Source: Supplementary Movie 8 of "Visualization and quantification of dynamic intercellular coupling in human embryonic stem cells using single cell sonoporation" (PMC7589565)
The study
The authors attach RGD-coated microbubbles to cultured human embryonic stem cells (H9 line) and apply one short ultrasound pulse (about 8 µs, 0.4 MPa). The pulse drives the bubble to open a transient pore in the membrane of the cell carrying it (sonoporation). They use this to study dye and calcium exchange between cells.

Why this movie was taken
It belongs to experiments on cells imaged without direct contact with the sonoporated cell. Cells are loaded with fura-2 AM, a calcium indicator. Single panel, pseudocolour ratio image: hue encodes the 340/380 nm ratio (it follows free intracellular calcium; no colour bar is shown), and brightness comes from the 340 nm signal. 20x objective, 37 °C. The methods give recordings of 6 min, 1 min before and 5 min after ultrasound; the file has 207 frames, with no printed clock or scale bar. The microbubble, the targeted cell and the pulse time are not marked in the supplied frames.

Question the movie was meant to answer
Does intracellular calcium change after the ultrasound pulse, in which cells, and when?

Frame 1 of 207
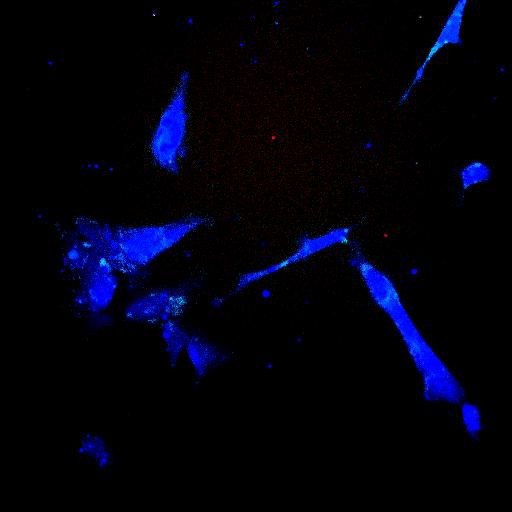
These human embryonic stem cells are at rest, with free calcium uniformly low: the fura-2 ratio sits at the low end of the scale (assuming the usual mapping) through nearly every cell body. Cells normally hold cytosolic calcium near 100 nM, against millimolar calcium outside, by pumping it out across the plasma membrane and into the endoplasmic reticulum. That steep gradient makes a membrane pore a powerful trigger, since calcium can rush in until the pore reseals and the pumps recover.

The experiment asks whether the signal also reaches cells not touching the punctured one. Gap junctions need contact, so spread across open space would probably need a released messenger such as ATP, which in many cell types acts on purinergic receptors to release stored calcium through IP3. The layout suits this question: several spindle-shaped cells lie apart, while others crowd into a cluster where direct coupling is possible. Two elongated cells nearly meet end to end, though fine processes too thin to resolve could still join them.

Slightly higher ratios appear along thin processes, at one cell's tip and in patches of the cluster; these may be local calcium differences, but ratios are noisy where dye signal is weak. If the file follows the stated protocol, this is the pre-pulse baseline.

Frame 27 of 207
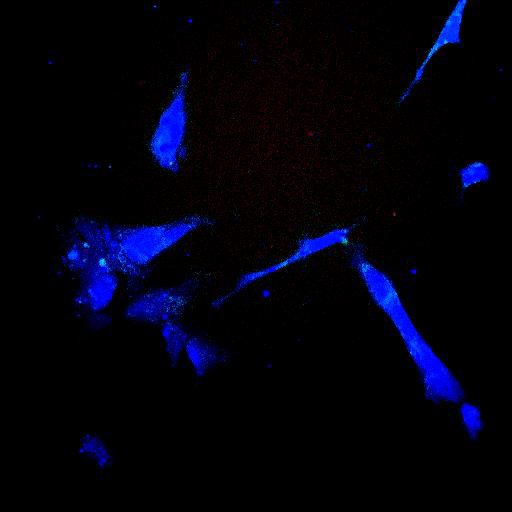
The cells hold their calcium low and steady: the fura-2 ratio in every cell body stays near its starting level, with no transient or wave in either the scattered cells or the cluster. The frame interval of this file is not given; companion recordings that print a clock take a frame every 3.45 seconds, which would put this about 90 seconds in, but nothing here marks a pulse. Such quiet means pumps and leaks are in balance, and these cells show no large spontaneous calcium spikes over this stretch, so a later sharp rise would be easier to attribute to ultrasound.

The raised ratios at the spindle cell's tip and at one spot in the cluster persist from frame to frame, so they are not random noise. They could reflect locally higher calcium, but also dye trapped in organelles or weak signal at thin edges. One dim cell in the cluster loses much of its speckled high-ratio patch; this gradual fading could be a small local calcium decline or dye loss, and other cells drift down only slightly.

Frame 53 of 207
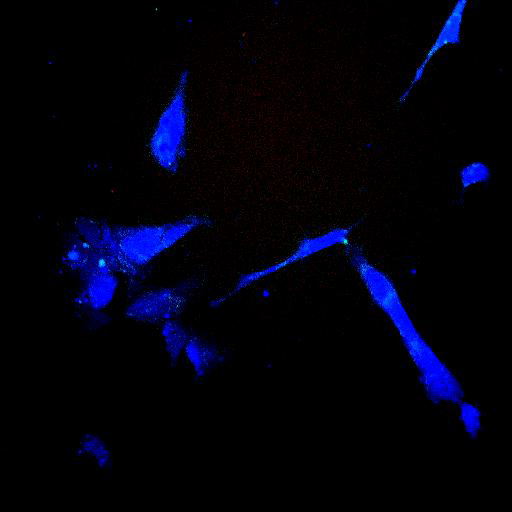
No cell body raises its calcium: the fura-2 ratio stays low in the scattered cells and throughout the cluster. Calcium entering through a sonoporation pore usually lifts the ratio within seconds, so this silence says nothing about the response until a pulse is known to have been given. At the 3.45 seconds per frame of the companion recordings this is about three minutes in, and the companion isolated-cell recording pulsed only at five minutes, so resting behaviour is the simplest reading.

The spot at the spindle cell's tip grows more compact and brighter while the adjoining cytoplasm stays low. Calcium entering there would be expected to spread along the cell, so this looks more like a small, dye-holding protrusion or vesicle shifting or coming into focus. The narrow dark gap between this tip and the partner's faint leading front fills in, so the two cells may be coming into contact. The dim cluster cell's speckle keeps thinning without an abrupt step, consistent with slow drift or dye loss.

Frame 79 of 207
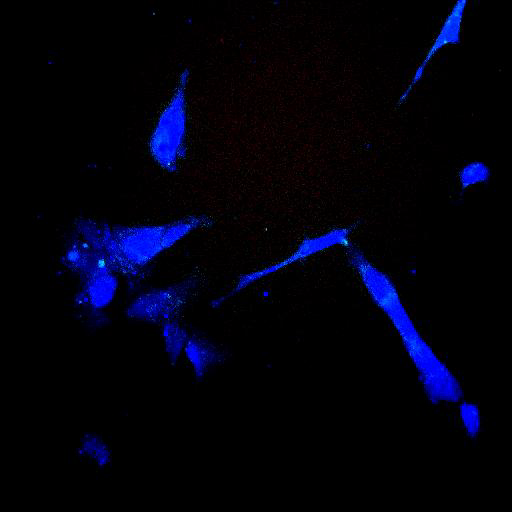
The cells still hold calcium at rest: every cell body, scattered or clustered, keeps its low fura-2 ratio, and none shows even a brief rise in any frame of this stretch. At the companion recordings' frame rate this is about four and a half minutes in. With no mark of a pulse and no response in any cell, the frames cannot tell a delayed pulse from an ineffective one, so they do not yet test whether a messenger such as ATP reaches neighbours.

The bright spot at the spindle cell's tip stretches toward the partner and begins to lose its raised ratio, without raising the adjoining cytoplasm, which again fits a small mobile protrusion or vesicle. The tip now abuts the partner's faint leading front with no dark gap that can be resolved, though touching membranes or junctions cannot be seen at this scale. The dim cluster cell's speckle has nearly gone and its ratio levels off, so the earlier thinning was a slow, real decline in signal, either a small local fall in calcium or loss of weak dye signal.

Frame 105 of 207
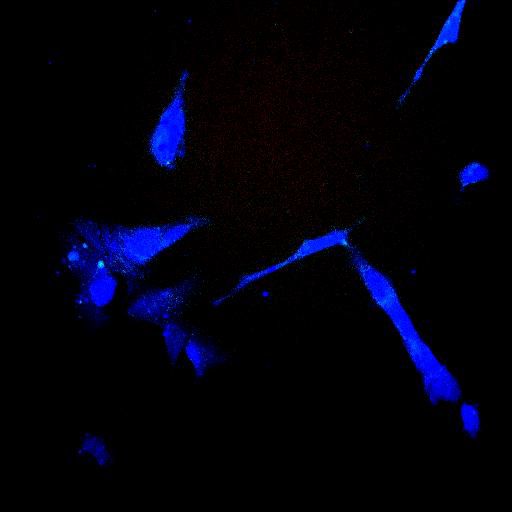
The cells still hold calcium low: no cell body, scattered or clustered, shows a rise in its fura-2 ratio in any frame so far. Nor does any cell lose its dye signal abruptly, so there is no sign of membrane leakage or death among them. At the companion recordings' 3.45 seconds per frame this is about six minutes in, which makes a long, quiet baseline: a spontaneous spike would be unusual in these cells, and any sharp rise now would stand out. No sign yet shows that a pulse has been given.

The raised ratio at the spindle cell's tip has faded to little above that of its cytoplasm, and the spot merges with the cell edge, again favouring a local structure over calcium entry. The tip and the partner's faint leading front remain close enough that contact cannot be ruled out, so this pair is the place where a calcium signal could most easily cross from one cell to the next.

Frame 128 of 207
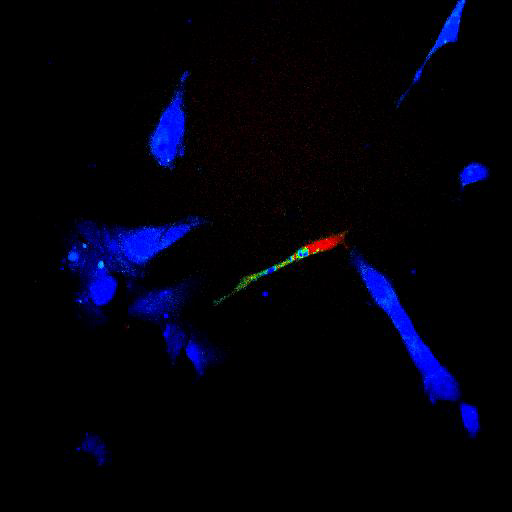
Calcium has flooded one cell, the spindle-shaped member of the end-to-end pair, which is probably the sonoporated cell. In frame 106 it is at rest; in frame 107 the end facing its partner is already at the top of the fura-2 scale, with a graded front partway along the body. By 108 nearly the whole body is high, and the front then slows along the thin process, reaching its far end by about 111 before the ratio climbs further. This wave places entry near the partner-facing tip, probably through the pore, with buffered diffusion carrying it onward, though store release could add to it.

The body stays high while dye signal drops first and most at that same tip, to about a quarter of its starting level, and less farther back. Calcium binding should raise the 340 nm signal, so the dimming suggests dye leaking through a pore there that has not resealed. Low-ratio pockets stand out where body meets process from frame 108, as their surroundings rise; they may be dye trapped in organelles or saturated pixels.

The partner, whose faint front abutted this tip, and all other cells remain at rest, so no spread is visible. The pulse was probably given just before frame 107, and the earlier quiet was baseline.

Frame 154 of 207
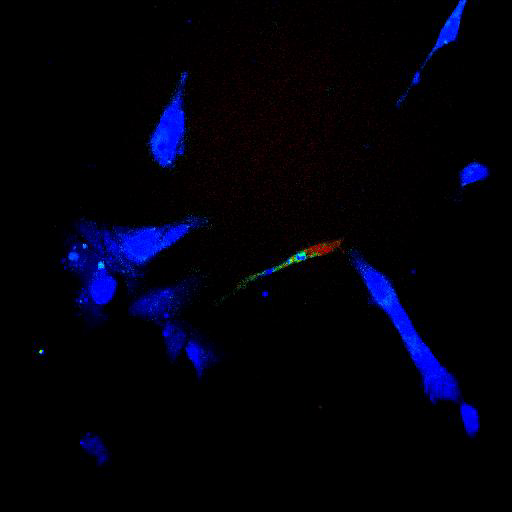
The punctured cell is not recovering: its body keeps a fura-2 ratio at the top of the scale and its process stays intermediate, while both steadily dim, the far end of the process nearly vanishing. Neighbours keep their brightness, so general bleaching is unlikely; dye is probably still leaking through an unsealed membrane, with calcium entry outpacing the pumps. As dye thins, however, high-ratio background may inflate the reading.

The low-ratio pockets persist despite the fading around them, which weakens my saturation explanation and favours dye held in closed compartments that a plasma membrane pore cannot drain.

The body's free end also shifts slightly while the process base barely moves, perhaps from loosened adhesion or calcium-driven contraction. Together these signs suggest serious injury, though death is not shown.

The partner, scattered cells and cluster remain at rest, so there is no visible calcium spread, either through a hidden contact or by a released messenger.

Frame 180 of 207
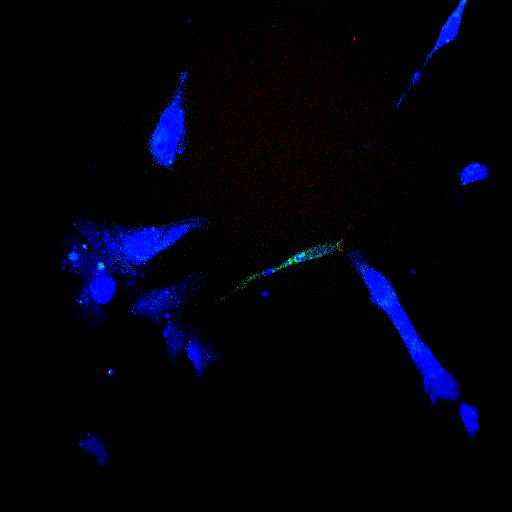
The punctured cell's calcium now appears to be falling. Its body holds the top fura-2 ratio until about frame 163, becomes mixed by 167, intermediate by 171 and lower still by 180, though not yet at rest. This revises my "not recovering". The membrane has probably resealed enough for pumps to export calcium and refill stores. The long plateau may partly reflect dye saturation, hiding an earlier, slower decline.

The thinning dye does not simply drag the reading toward the high-ratio background, since the ratio moves the opposite way. Yet the body stays dim and grainy, so cytosolic dye loss could also leave low-ratio trapped dye dominating the signal; recovery is likely but unproven. The process stays intermediate, so the body now reads lower than parts of it, perhaps because slow diffusion delays clearance there. The tip facing the partner remains high but is too faint to identify as the pore site.

The partner, scattered cells and cluster still show no calcium response.

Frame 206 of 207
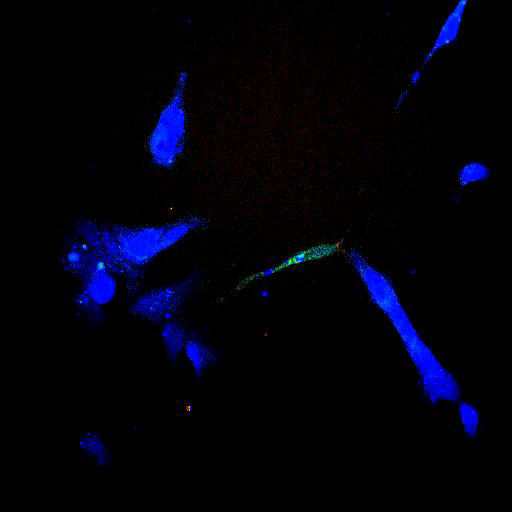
The punctured cell's recovery has stalled: its body does not continue toward rest but holds an intermediate fura-2 ratio that creeps slightly upward after frame 180. I therefore leaned too far toward resealing and store refilling; a small persistent leak against the pumps, or pumps weakened by injury, would fit as well. The body also stops dimming noticeably, so dye loss has slowed, either because the pore has mostly closed or because little mobile dye remains. With so faint a signal, high-ratio background alone could cause the small upward creep; the ratio no longer reports calcium reliably, and survival is undecided.

The process stays intermediate to high, and the low-ratio pockets persist at nearly their original brightness, still consistent with trapped dye.

The partner, scattered cells and cluster remain at rest to the end. In this movie, calcium rises in one cell, first at its partner-facing tip in frame 107, with no visible response in any other cell. Any released messenger was absent, too dilute, or unable to trigger a detectable rise here. Functional coupling to the partner cannot be judged, because contact between the two is not established.

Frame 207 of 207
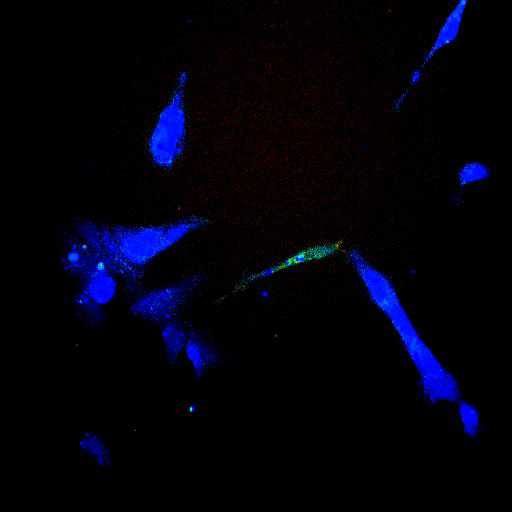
The system does not visibly change over this single-frame step: the punctured cell's body keeps its intermediate fura-2 ratio and faint signal, and the partner, scattered cells and cluster stay at rest. This fits a plateau, with any remaining calcium leak roughly matched by the pumps, but one frame cannot distinguish that from too little cytosolic dye to report calcium.

Part of the outer process reads slightly lower, though its faint pixels flicker this much between frames, so I would not call it calcium clearance. The low-ratio pockets stay in place, as expected of trapped dye.

Without established contact with the punctured cell, these neighbours do not really test gap junctions. Their silence argues mainly against an effective released messenger, such as ATP, under these conditions. Because the rise began about halfway through the file, the nominal protocol cannot give reliable times for the response or its partial decline.

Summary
Resting stem cells pump cytosolic calcium far below the outside level, so a membrane pore lets it rush in. Every cell body held a low fura-2 ratio through frame 106. In frame 107 one spindle-shaped cell, probably the sonoporated one, went to the top of the scale at its partner-facing end. The rise filled the body by 108 and reached the far end of its long process by about 111, where it kept climbing to intermediate or high ratios by 128. Calcium therefore entered near that tip and spread inward, by diffusion and perhaps store release. The cell also dimmed, first at the same tip, most likely by losing dye through the pore. Its body stayed high until about frame 163, fell steeply to intermediate by 171 and lower by 176, then crept slightly upward to 207. Resealing and pumping could explain the fall, but so could loss of cytosolic dye. No other cell visibly responded. Companion recordings print 3.45 seconds per frame; if this file matches, the rise came about 6 min in and the high plateau lasted a little over 3 min. Real-time studies of sonoporation report resealing over more than 1 to 10 min (PMC9031838), so that duration would be plausible.

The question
Calcium rises in one cell, first seen at frame 107 and absent at 106. It stays high until about frame 163, then falls partway. The end-to-end partner, the scattered cells and the cluster stay at rest through 207, in every frame, so calcium shows no visible spread. The movie answers which cell responds clearly, but when only partly: the pulse is unmarked, so the delay after ultrasound cannot be measured. In the companion isolated-cell recording the response appears in the first frame after the marked pulse, so the pulse here was probably just before frame 107. Attributing the rise to sonoporation is inference, though its abruptness, the tip-first wave and the dye loss support it. Transients shorter than the frame interval could be missed. Gap-junction coupling is not tested: the authors describe these neighbours as not in direct contact, and although the partner's faint front reaches the responder's tip before the rise, true contact cannot be resolved.

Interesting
First, low-ratio pockets stand out where the responder's body meets its process from frame 108 and keep most of their brightness to 207 while the surrounding dye fades to about a fifth. They are probably dye trapped in organelles that a plasma membrane pore cannot drain; acidic ones would read low because acid weakens fura-2's calcium binding. Moderately sure. Co-label lysosomes and mitochondria, and check the raw 340 and 380 nm images for saturation.

Second, the front crosses the body within about two frames but slows in the process, whose ratio keeps climbing for some twenty frames, yet parts of the process read higher than the body by frame 180. Slow diffusion and weaker clearance in the process could explain this; unequal dye loss could too. The early lag is secure, the later reversal less so. Test with a dextran-bound indicator, with and without external calcium or store depletion.

Third, a high-ratio spot marks the responder's partner-facing tip early on and fades before the rise, which then starts at that end; the same end also loses dye first. The shared site of entry and loss points to a pore near the tip. Whether the spot was a protrusion or an optical effect of the attached bubble is a guess. Brightfield imaging with propidium iodide entry would locate bubble and pore.

